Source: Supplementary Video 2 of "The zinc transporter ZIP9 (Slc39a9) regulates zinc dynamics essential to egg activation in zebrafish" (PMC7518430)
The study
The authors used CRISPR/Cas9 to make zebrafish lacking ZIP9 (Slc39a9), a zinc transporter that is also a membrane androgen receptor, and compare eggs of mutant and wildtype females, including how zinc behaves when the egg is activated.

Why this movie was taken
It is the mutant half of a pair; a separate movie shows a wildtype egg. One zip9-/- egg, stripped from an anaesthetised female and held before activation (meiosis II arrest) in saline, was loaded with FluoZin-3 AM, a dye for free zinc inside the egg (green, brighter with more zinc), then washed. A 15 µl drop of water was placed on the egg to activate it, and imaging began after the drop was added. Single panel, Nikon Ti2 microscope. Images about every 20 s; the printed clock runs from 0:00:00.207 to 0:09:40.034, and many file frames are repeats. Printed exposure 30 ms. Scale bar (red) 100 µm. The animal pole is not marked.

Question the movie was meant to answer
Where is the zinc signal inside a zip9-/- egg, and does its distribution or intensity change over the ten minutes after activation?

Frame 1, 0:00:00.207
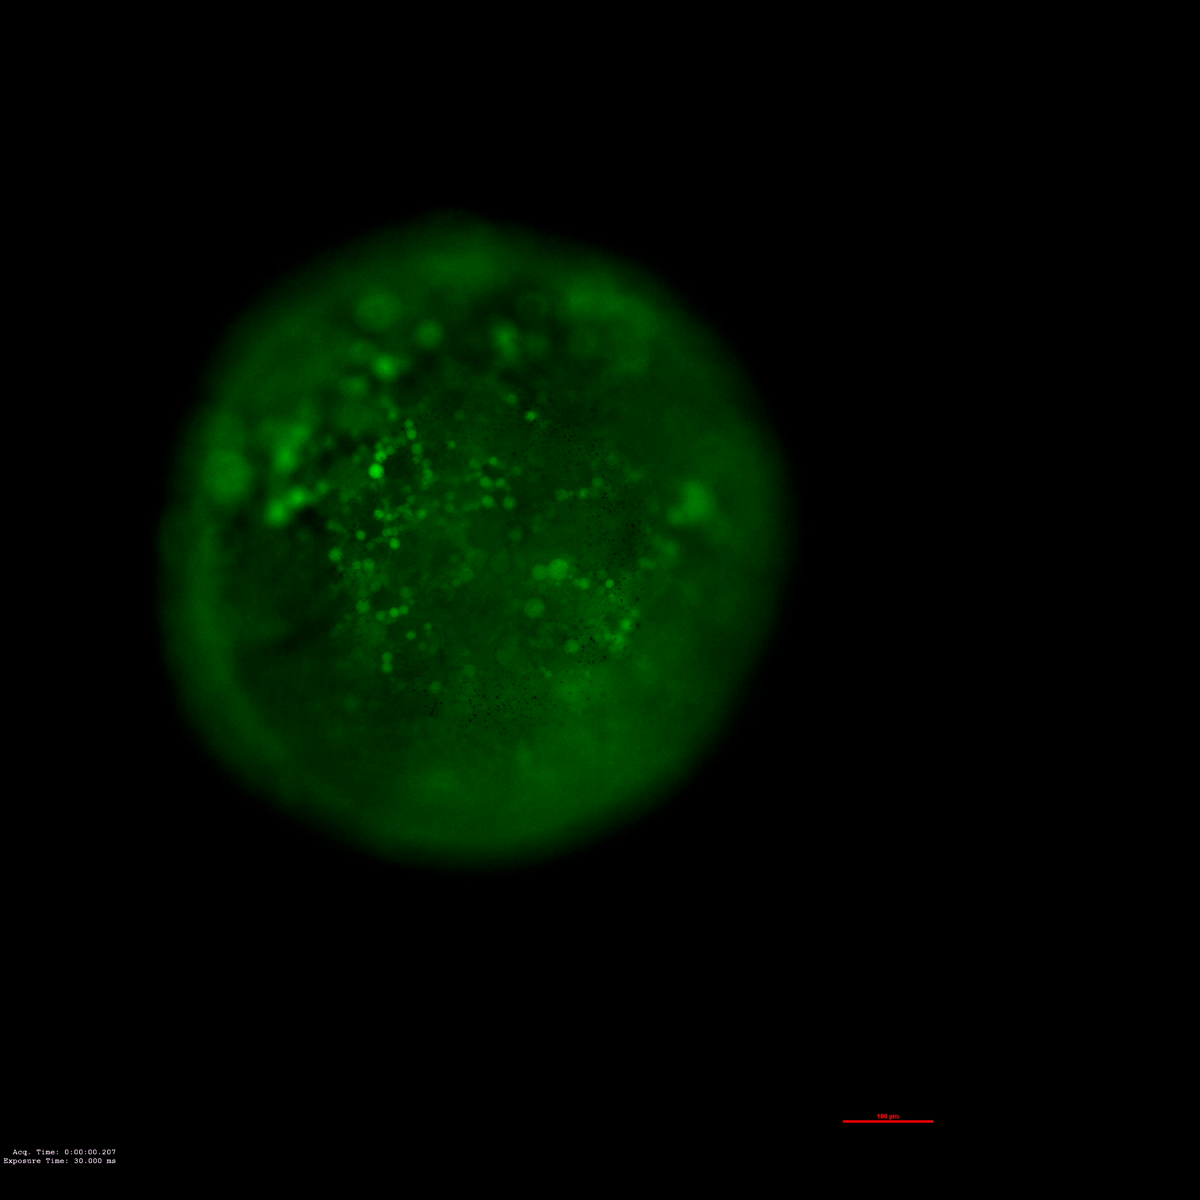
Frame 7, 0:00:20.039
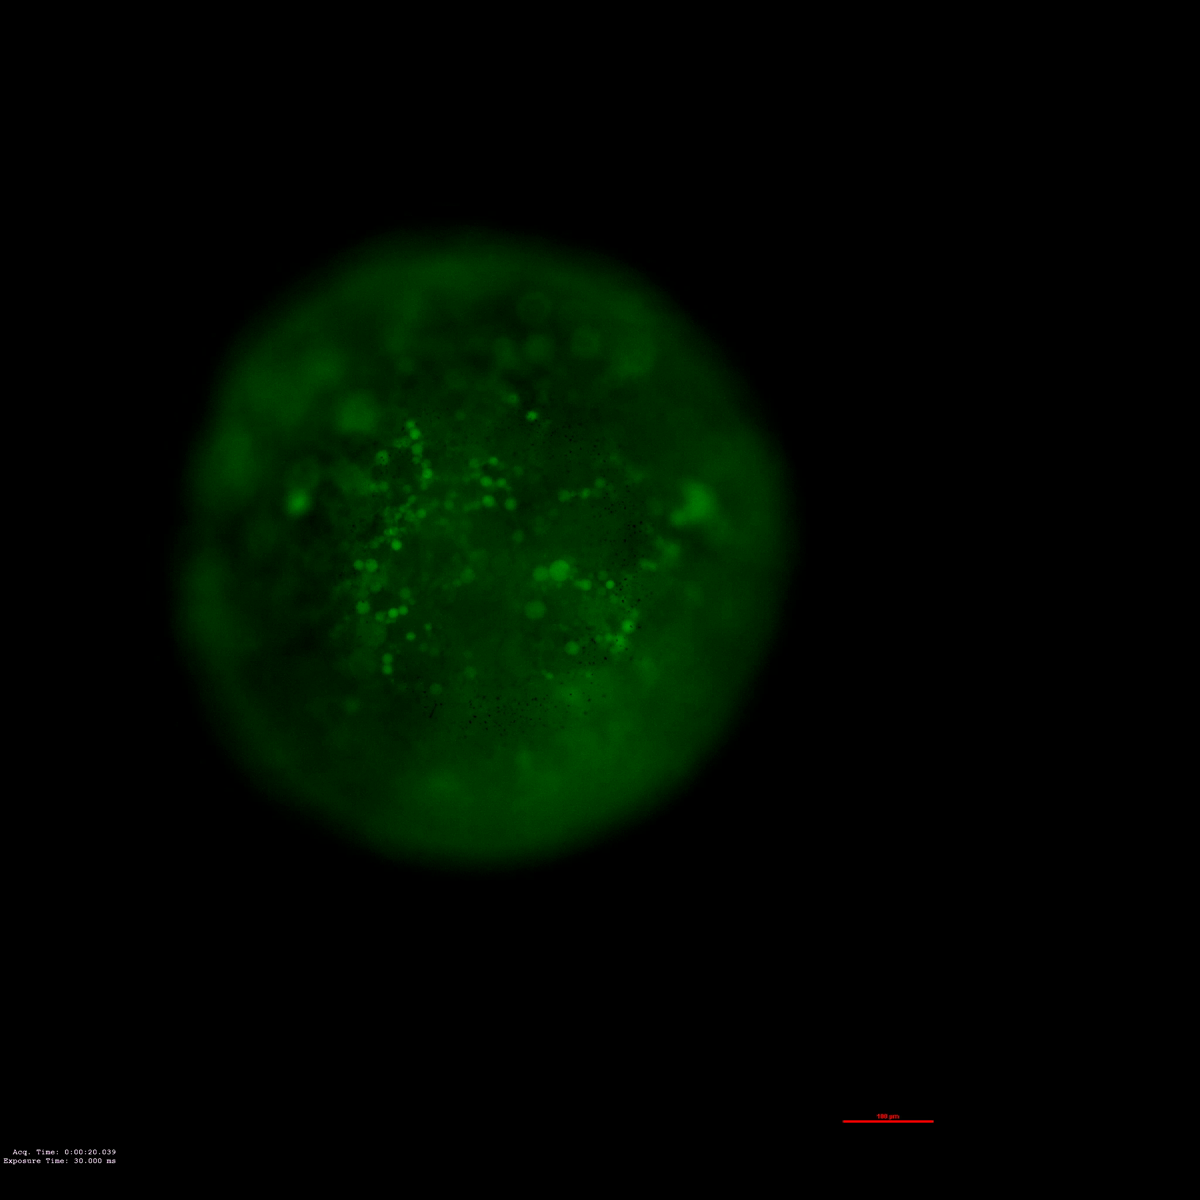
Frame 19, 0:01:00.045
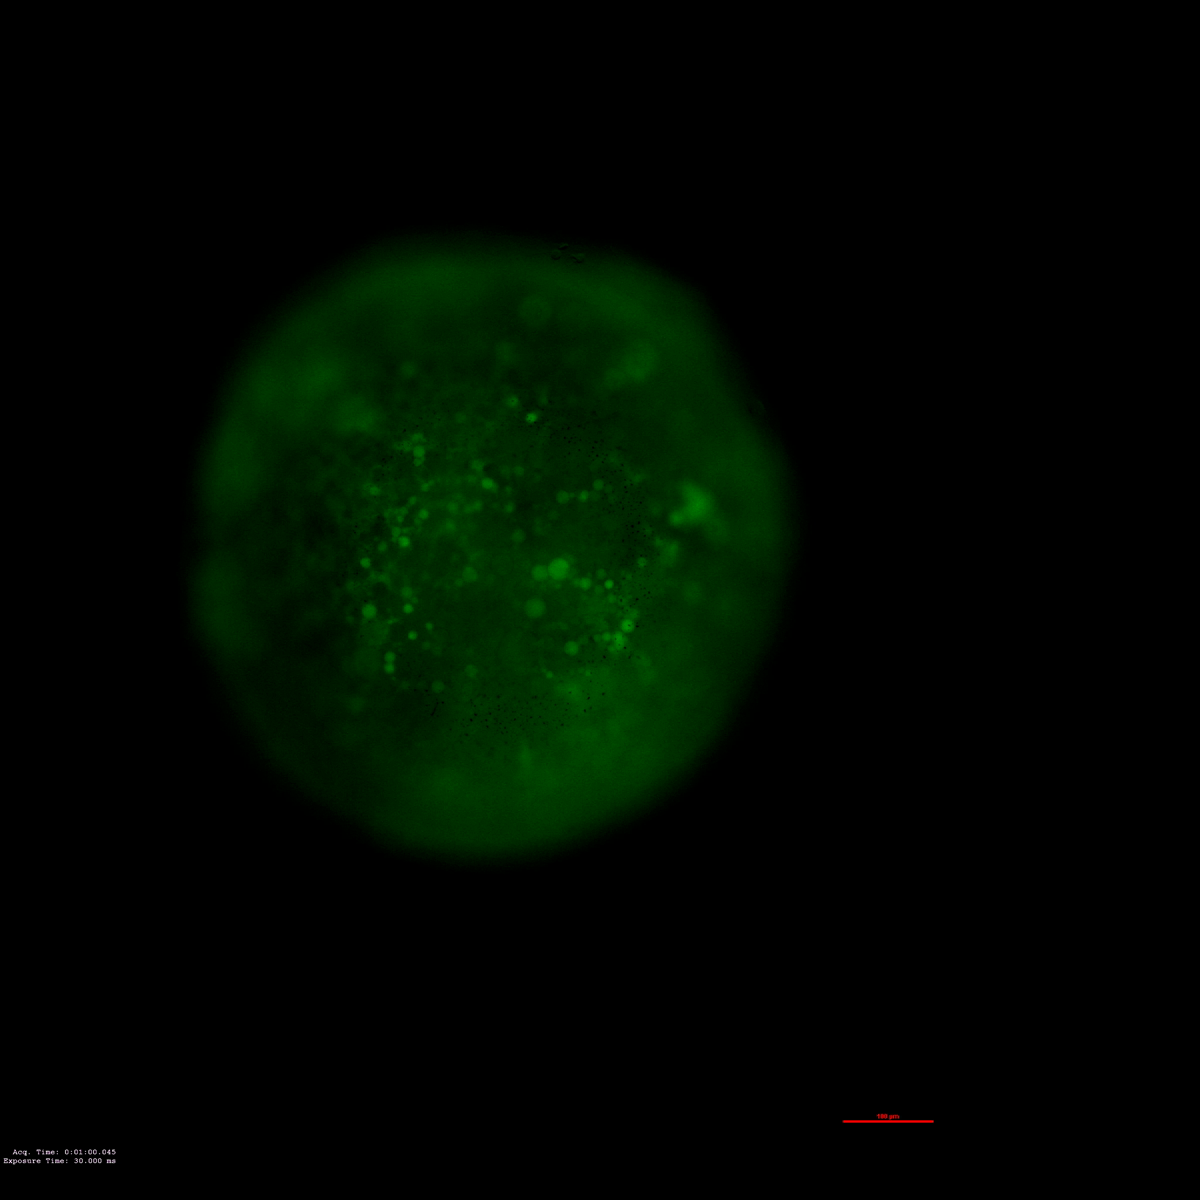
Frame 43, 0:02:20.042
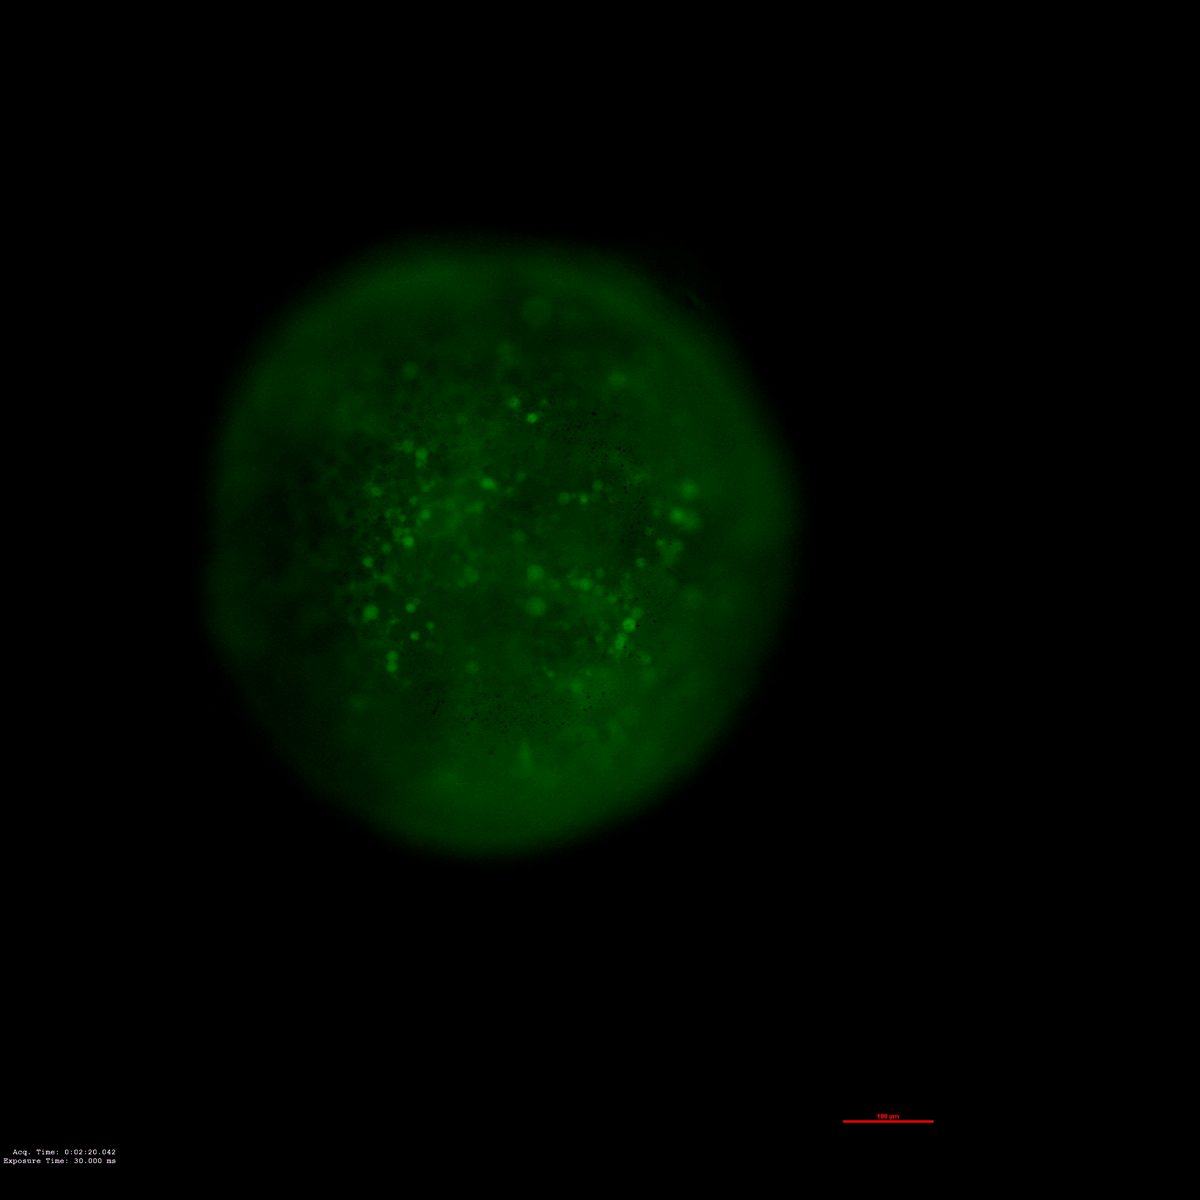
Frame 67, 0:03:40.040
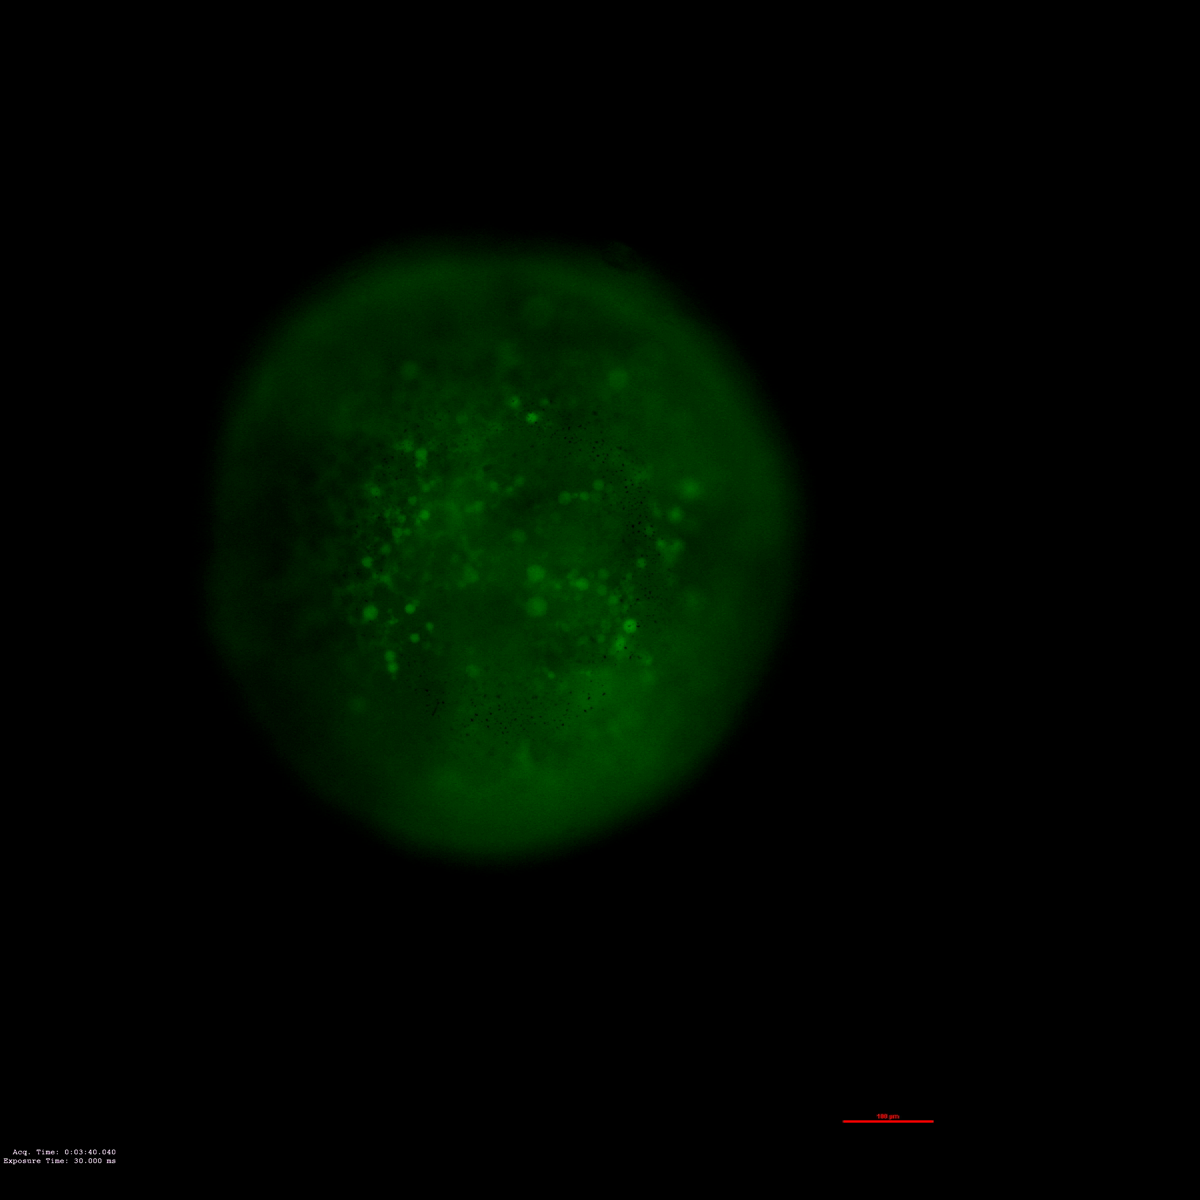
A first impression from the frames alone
Zinc-bearing bodies are lost in a sequence across the zip9-/- egg, starting on one flank. Seen: between 0:00 and 0:20 most bright defocused clusters at one flank and the brightest sharp body vanish. The chains farther in thin by 1:00. The opposite side is largely spared until about 1:20-2:20, when its marginal cluster breaks down to a few bodies. Known: fish eggs activate with a travelling calcium wave that drives cortical granule exocytosis. Inference: an egg lacking ZIP9 can still empty much of its zinc store in a spatially ordered way, so the defect may lie in filling rather than triggering. Water reaching that flank first, or movement out of focus at the margin, could give a similar order.

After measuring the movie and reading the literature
Mutant egg empties zinc stores from one side
In the one filmed zebrafish egg lacking ZIP9, 33 of 109 zinc-bright bodies, mostly on one flank, were gone within 20 seconds of the first image and others followed farther in over about two minutes, while 29 of 55 in the far half never met the loss criterion in ten minutes.

When a fish egg meets water, a calcium wave makes vesicles under its surface discharge, lifting the chorion. Here those vesicles carry zinc, and eggs lacking ZIP9 release less. Does the filmed mutant egg empty them in a spatial order? Calcium, the animal pole and where the water first touched cannot be tested in this movie, and there is no second mutant egg to repeat it in.

Seen: 33 of 109 bodies were gone by 20 s, 9 of 10 at the extreme left against 0 of 10 at the extreme right. Loss time follows an upper-left to lower-right axis (rho 0.74, chance limit 0.24). Chains beside the flank thin by 60 s; a right inner sphere fades from 120 s and the right marginal cluster halves at 140 s. In the far half 29 of 55 never met the loss criterion, against 7 of 54 in the near half.

Several measurements weaken this. Without the first-interval losses the order is much fainter (rho 0.36, p 0.005; borderline in two narrower subsets), so it is mostly one early flank event plus a weak later trend. Edge bodies go earlier in general, and within 100 um of the centre near and far sides hardly differ (6 of 12 against 8 of 22). The axis still holds after adjusting for radius and brightness.

Focus is a poor account of the upper-left inner losses: dark specks that move with the egg keep their contrast while the bodies fade. On the flank itself the specks cannot be matched, so focus or roll is not excluded there. Bleaching would not spare one side.

The likeliest cause is wave-like cortical discharge, possibly from the animal pole, but this is inferred. Water contact order and local damage remain open; the flank darkens to the end. The one mutant egg filmed with zinc dye outside it brightens almost evenly, which does not support a one-sided start. The idea that filling, not triggering, is defective is not shown: the retained far half could mean that triggering did not spread.

The paper shows four time points of this egg and animal-pole release in wildtype, not order or retention in a mutant. Waves from animal to vegetal pole and partial granule retention in par2a mutants are known. So this is a real but modest extension of a known pattern, in one egg. Imaging calcium and zinc together from before water is added would decide it.

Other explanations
1) Water reached that flank first: about 25%; compatible with real exocytosis; drop direction unrecorded. 2) Focus or roll of the flank as main cause: about 15%; for it, clusters defocused from the start, upper-left match only 0.42 at 0-20 s, no specks to test the flank; against it, in-place loss with speck contrast kept in the inner field. 3) Local damage or leak after 2-4 h dye loading at 37 C: about 10%; the flank keeps darkening, 64.6 to 9.4, and would look alike. 4) Edge-first loss without a side: about 5%; radius matters (rho -0.46) but the axis survives adjustment. 5) Bleaching: about 2%; the far half keeps 98% at 20 s. 6) 'Filling rather than triggering' defect: untested; the retained far half allows incomplete triggering equally. Percentages overlap because 1 and the wave can both be true.

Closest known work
Nearest, opened: PMC7518430, the source: this egg's vesicle loss at four times, and WT zinc release starting at the animal pole outside the egg. Left as new: per-body order and far-side retention in 1 mutant egg. PMC12173237 (opened, passages): par2a mutants with weak calcium keep cortical granules and lift the chorion variably; same kind of partial failure, other gene, no zinc dye. PMC8446563 (opened, passages): review; zebrafish calcium waves run animal to vegetal and calcium drives granule exocytosis; no zinc order. PMC7423145 (opened, passages): zinc release from zebrafish eggs on hydration; zinc wave around Xenopus eggs; no body-level order. PMC11821946, PMC10284390 (opened, passages): granule transport and competence; no order of zinc loss found. Lee 1999 calcium-wave paper: seen only as a citation.

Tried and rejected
Rejected as sole causes: field drift or jump, bleaching and threshold choice, start brightness (rho -0.13, p 0.18) and radius. Not claimed: a wave speed (about 250 um between median loss at 20 and 140 s gives about 2 um/s, but the first interval already spans 0-202 um); a WT-mutant difference in order or retention (1 egg each, and rising haze lowers WT contrast); edge retreat (the threshold contour moves as the flank dims). Searches: checks.

